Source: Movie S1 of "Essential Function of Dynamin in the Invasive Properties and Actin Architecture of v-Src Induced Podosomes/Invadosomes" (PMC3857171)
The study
The authors ask what the large GTPase dynamin does at invadosomes, actin-based adhesion structures that occur singly or grouped in ring-shaped rosettes. They use mouse embryonic fibroblasts transformed with v-Src, with dynamin genes present or removed, and live imaging.

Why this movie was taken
It is part of the basic description, before dynamin is removed. According to the matching figure, the cells lack dynamin 1 but keep the floxed dynamin 2 gene (SKO-v-Src-MEFs). They express dynamin 2 fused to the red protein pTRFP and sit on a layer of Oregon Green gelatin; local loss of the gelatin signal reports digestion. Three panels side by side, unlabelled: apparently dyn2-pTRFP in grey (left), gelatin in grey (middle), and the merge with dynamin red and gelatin green (right). The caption gives 0.016 Hz, about one frame per minute; 100 frames. No clock or scale bar is printed.

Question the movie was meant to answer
Where is dynamin 2 over time, how does its pattern change, and how does it relate in space and time to any change in the gelatin beneath?

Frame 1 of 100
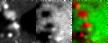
This v-Src-transformed fibroblast has dynamin 2 concentrated at its underside in a few discrete foci, and the gelatin is already depleted beneath several of them. In such cells, constitutively active Src drives assembly of invadosomes: actin-rich cores anchored to the matrix by adhesion and scaffold proteins, which deliver proteases such as MT1-MMP in related systems. Dynamin 2, a GTPase best known for pinching off endocytic vesicles, also binds actin regulators, so it could act here through membrane traffic, actin organisation or both. The cell still has its floxed dynamin 2 gene, so the movie can show where the tagged protein goes and when gelatin is lost, but not whether dynamin is required.

The dynamin 2 foci rise above a faint signal, probably the cytosolic and membrane pool, which ends at what is probably the cell margin beside a dark, cell-free area. The broad cluster and the bright focus next to it each sit over a compact gelatin hole, suggesting local digestion, though pushing the gelatin aside could contribute. A smaller focus lies within a wider depleted area, perhaps left by earlier invadosomes. No clear rosette is resolved yet. Because these holes predate the recording, this frame cannot tell whether dynamin arrived before the digestion.

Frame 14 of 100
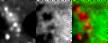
Over these roughly 13 minutes, the cell redistributes dynamin 2 among existing candidate invadosome sites, most clearly just below the broad cluster. There, one compact focus spreads within the first few minutes and resolves into several smaller foci around a dimmer centre. This could be an early rosette, formed as new invadosomes assemble around older ones, but a focus breaking up would look similar.

As that site rearranges, the gelatin beneath it partly recovers, starting at about frame 10 and peaking at 11 to 12, before darkening slightly again by 14. Digested gelatin would not regrow, so this depression was probably partly mechanical, with matrix pushed aside by actin-rich protrusions and relaxing afterwards. A focus shift alone fits poorly, because the hole under the broad cluster stays dark and grows in area by about half, consistent with continuing digestion.

The uppermost focus enlarges, holds for several minutes and shrinks by frame 14, yet gelatin signal persists there. Local dynamin 2 enrichment therefore does not guarantee rapid matrix loss. Exchange with cytosolic dynamin probably underlies these fluctuations.

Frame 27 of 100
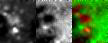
The cell spreads into the cell-free gap beside the broad cluster: its margin advances there by about the width of the cluster's hole, fastest after frame 20, and the visible gap shrinks to well under half. The opposite margin hardly moves relative to the matrix, so retraction does not explain the losses of dynamin 2 on that side.

There, the uppermost focus and the isolated focus over the wider depleted area both drop out in the same one-minute step, frames 20 to 21, while dynamin elsewhere is unchanged. Such abrupt loss could mean membrane structures leaving the underside or rapid release of dynamin, rather than gradual invadosome disassembly. In the broad cluster, the bright foci dissolve into a diffuse patch by frame 16. The gelatin under the patch and the isolated site stays dark, which favours digestion there.

The site below the cluster behaves differently. Its gelatin depression deepens again around frames 19 to 21 beneath three foci, which draw together from about frame 23 into one intense focus as the depression refills. This second refilling strengthens the mechanical reading and weakens my early-rosette suggestion, since rosettes typically expand outward. Actin rearrangement probably drives the coalescence, though loss of some foci and growth of another could look similar.

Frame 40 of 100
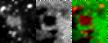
The cell appears to extend matrix loss outward at the broad cluster: its diffuse dynamin 2 patch widens into a nearly uniform plateau while the gelatin hole beneath grows in area by about half, to almost the same footprint. This revises my reading of that hole as mainly a record of past activity. Dynamin may be spread through a dense invadosome assembly without a resolved ring, though membrane settling into the growing pit could also raise its signal.

Below it, the gelatin hole deepens again from about frame 29, within a few minutes of the intense focus forming. The focus elongates by frame 31, then splits into several dimmer foci from frame 33. The hole now persists beside and between them, favouring digestion, but two earlier refillings there keep displacement possible.

The cell has nearly closed the neighbouring gap by frame 31. Near the opposite upper side, a new focus brightens from about frame 34 over still-preserved gelatin, so it may be a young invadosome or an endocytic structure. The abrupt background drop between frames 32 and 33 leaves the plateau's brightness unchanged, so it probably reflects focus or display scaling; newly visible faint puncta are uncertain as new assemblies.

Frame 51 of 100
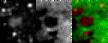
The cell's dynamin 2 plateau at the broad cluster dims by about a third in one short step, frames 43 to 46, then holds steady through frame 51 without the gelatin recovering. Its footprint hardly shrinks, and the hole beneath stays fully dark and widens by about a fifth. The general background and the focus near the opposite upper side also dip, but that focus loses only about 15 percent, so bleaching or focus explains at most part of the change. Some invadosome components may have left, yet the plateau that remains argues against ongoing disassembly. The dimming also suggests that membrane filling a pit does not by itself set this signal, though membrane withdrawing from the pit could contribute.

Below it, the scattered foci give way to one compact focus by about frame 47, as happened around frame 23. This time the gelatin does not refill; the hole extends beyond the focus, so digestion now looks likelier there than simple displacement.

The focus above the cluster shrinks over persistently dark gelatin. The opposite upper focus, bright for about 15 minutes, still overlies preserved gelatin. That is long for a single endocytic pit. In companion recordings, bright dynamin foci outside the rosette usually lack local actin or cortactin enrichment, so a longer-lived membrane structure is at least as likely as a non-degrading invadosome.

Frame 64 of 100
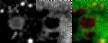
The cell reorganises the broad cluster into a ring of dynamin 2, now the best candidate for an invadosome rosette. From about frame 53 the plateau regains signal at its periphery, brightest along its lower edge by frames 55 to 57, while its centre dims. The ring closes by about frame 62 and is fainter by frame 64. The dynamin footprint grows by about 70 percent in area, but the gelatin hole by only a tenth or so, so the rim spreads onto matrix that still gives signal and its bright crest lies near the hole's edge. In other Src-driven rosettes, new units assemble at the outer rim while older ones disassemble at the inner rim [PMC4382279]. That probably operates here, though membrane lining the pit's walls could also brighten its rim.

The compact focus below fades and breaks up after about frame 60 over a hole that stays dark, again favouring digestion. Bright foci near the lower side from frame 52, and beside the persistent upper focus from 63, overlie preserved gelatin, so dynamin accumulation alone does not report degradation.

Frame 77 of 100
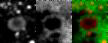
The cell keeps the dynamin 2 ring at the broad cluster and expands it by about a tenth in diameter, so its fainter rim at frame 64 was not the start of disassembly. The rim dims until about frame 68 and regains signal by about 73, while the centre stays darker relative to the rim than at frame 64. This strengthens the rosette reading: invadosome units probably turn over inside as others assemble outside. A focus on the lower rim emerges from about frame 65, is brightest near 75 and remains as a dimmer bump at 77, suggesting uneven local recruitment.

The gelatin hole widens modestly, and the walls around it thin. The strip separating it from the next hole moves, but the neighbouring hole moves with it as the whole field creeps slowly, so this is not evidence of pushing.

Below, scattered foci again give way to one compact focus by frame 73, now at the hole's edge. Above the ring, faint puncta become a bright focus by 73 over gelatin that remains detectable. One of the paired upper foci dims by 75 to 77 while its neighbour persists, arguing for site-by-site turnover rather than a cell-wide change.

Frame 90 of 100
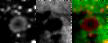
The cell matures the rosette mainly from the inside. Its dynamin 2 ring becomes rounder and more even while the dim centre deepens and broadens, yet its outer diameter grows by only about a tenth. This fits invadosome units disassembling centrally while dynamin persists in the active rim.

The gelatin hole opens on its poorly preserved side, where the residual wall breaks from about frame 83 and the hole joins older depleted matrix. Wall loss without refilling favours digestion. The apparent advance toward preserved gelatin is less certain because neighbouring foci and holes shift the same way.

The lower-rim focus stays visible, stretches outward by 84 to 86 and lies just outside the ring by 90, over gelatin that is still detectable. A rim unit probably separated, though a new neighbour forming as the old focus faded could look similar. The focus below stays compact and nearly as bright, and by frame 85 the gelatin directly beneath it is almost lost, so it no longer sits at the hole's edge. Matrix loss there may have reached it, or the focus may have moved into the hole.

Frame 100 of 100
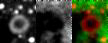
The cell strengthens and enlarges the rosette in these last ten minutes. Its dynamin 2 rim brightens from about frame 92 to 97, then levels off, and becomes more even as the centre darkens relative to it. Nearby foci and the general background brighten too, so part of this gain is probably focus or exposure rather than recruitment; the larger outline and sharper ring are firmer evidence. The outer edge advances mostly toward the better-preserved matrix and the lower side. The satellite focus brightens to frame 92 and fades by 95. A punctum stands just outside the rim again at 96 and is gone by 97, so absorption into the ring is only one possibility.

The remnant of gelatin wall on the poorly preserved side fades by about 97, and by 100 the hole merges broadly with the older depletion above. A weakened strip toward the lower hole survives. Loss without refilling favours digestion, although gelatin is softer in the last frame, so the final thinning is less certain.

Elsewhere, a loose loop of puncta gives way to one bright focus by 97 over preserved gelatin. Dynamin 2 thus tracks the rosette's rim through its expansion, but is not itself a degradation marker; whether it is required remains untested.

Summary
In this v-Src-transformed fibroblast, dynamin 2 concentrates at changeable ventral structures, several of them invadosome candidates, while the gelatin keeps a longer record of matrix loss. At the start, a broad cluster and nearby foci already overlie holes. Over the first 30 min the cell spreads into a neighbouring cell-free gap, and foci appear, fragment and compact; two vanish within one minute. The gelatin just below the cluster refills partly at about 10 min and again at about 25 min, suggesting displacement; a hole that persists forms there at about 28-33 min. The cluster spreads into a plateau by 39 min, dims by a third at 42-45 min, holds, then regains signal at its edge with a dim centre, forming a ring by about 61 min. This probable rosette rounds up and enlarges, again in the last ten minutes, while its hole widens and merges with older depletion. In other Src-driven rosettes, actin units assemble at the outer rim and disassemble inside [PMC4382279], and proteases cut the matrix. Similar turnover probably operates here, but neither actin nor proteases are labelled.

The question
The movie answers clearly where dynamin 2 goes, and partly how it relates to gelatin loss. Dynamin 2 occupies discrete foci and a broad cluster (frame 1), which becomes a diffuse patch (27, 51) and then a ring (77, 100). The ring's crest lies near the edge of the hole and its outer part over residual gelatin. Between frames 51 and 64 the dynamin footprint grows by about 70 percent and the hole by only a tenth, and wall remnants fail later, from about 83. This is consistent with dynamin spreading ahead of matrix loss, though slow field drift limits the precision. At the lower site, an intense focus at 27 precedes the lasting hole, but that site had been equally dark earlier, so the order is weak. The main hole predates the recording. Bright foci over preserved gelatin (51, 100) show that enrichment alone does not report degradation. Dynamin's requirement is untested.

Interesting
First, the rosette candidate arises from a filled patch that dims before its centre clears, over matrix already lost. Loss of anchorage could favour central disassembly. The sequence is clear, the cause speculative; membrane lining the pit could mimic a ring. In companion recordings, diffuse dynamin 2 covers actin-, cortactin- and paxillin-rich rosettes, which supports the identification. Three-dimensional imaging with actin, Tks5 and membrane markers, plus FRAP of rim and centre, would test the cause.

Second, some bright foci remain over preserved gelatin, one for about 65 minutes, to the end, and another for almost 50. They could be non-degrading invadosomes or long-lived membrane compartments. Their persistence is fairly certain, their identity unknown; in companion recordings, bright dynamin foci outside the rosette usually lack local actin or cortactin enrichment, which favours membrane. Clathrin, cortactin and MT1-MMP co-imaging would separate these possibilities.

Third, gelatin signal returns twice at the lower site, then stays low after the later loss. The cell may push matrix aside before digesting it, though the foci moved and focal changes could contribute; confidence is moderate. Protease inhibition, bead-tracked deformation and z-stacks, followed by acute actin disruption to look for recoil, would distinguish force from digestion.

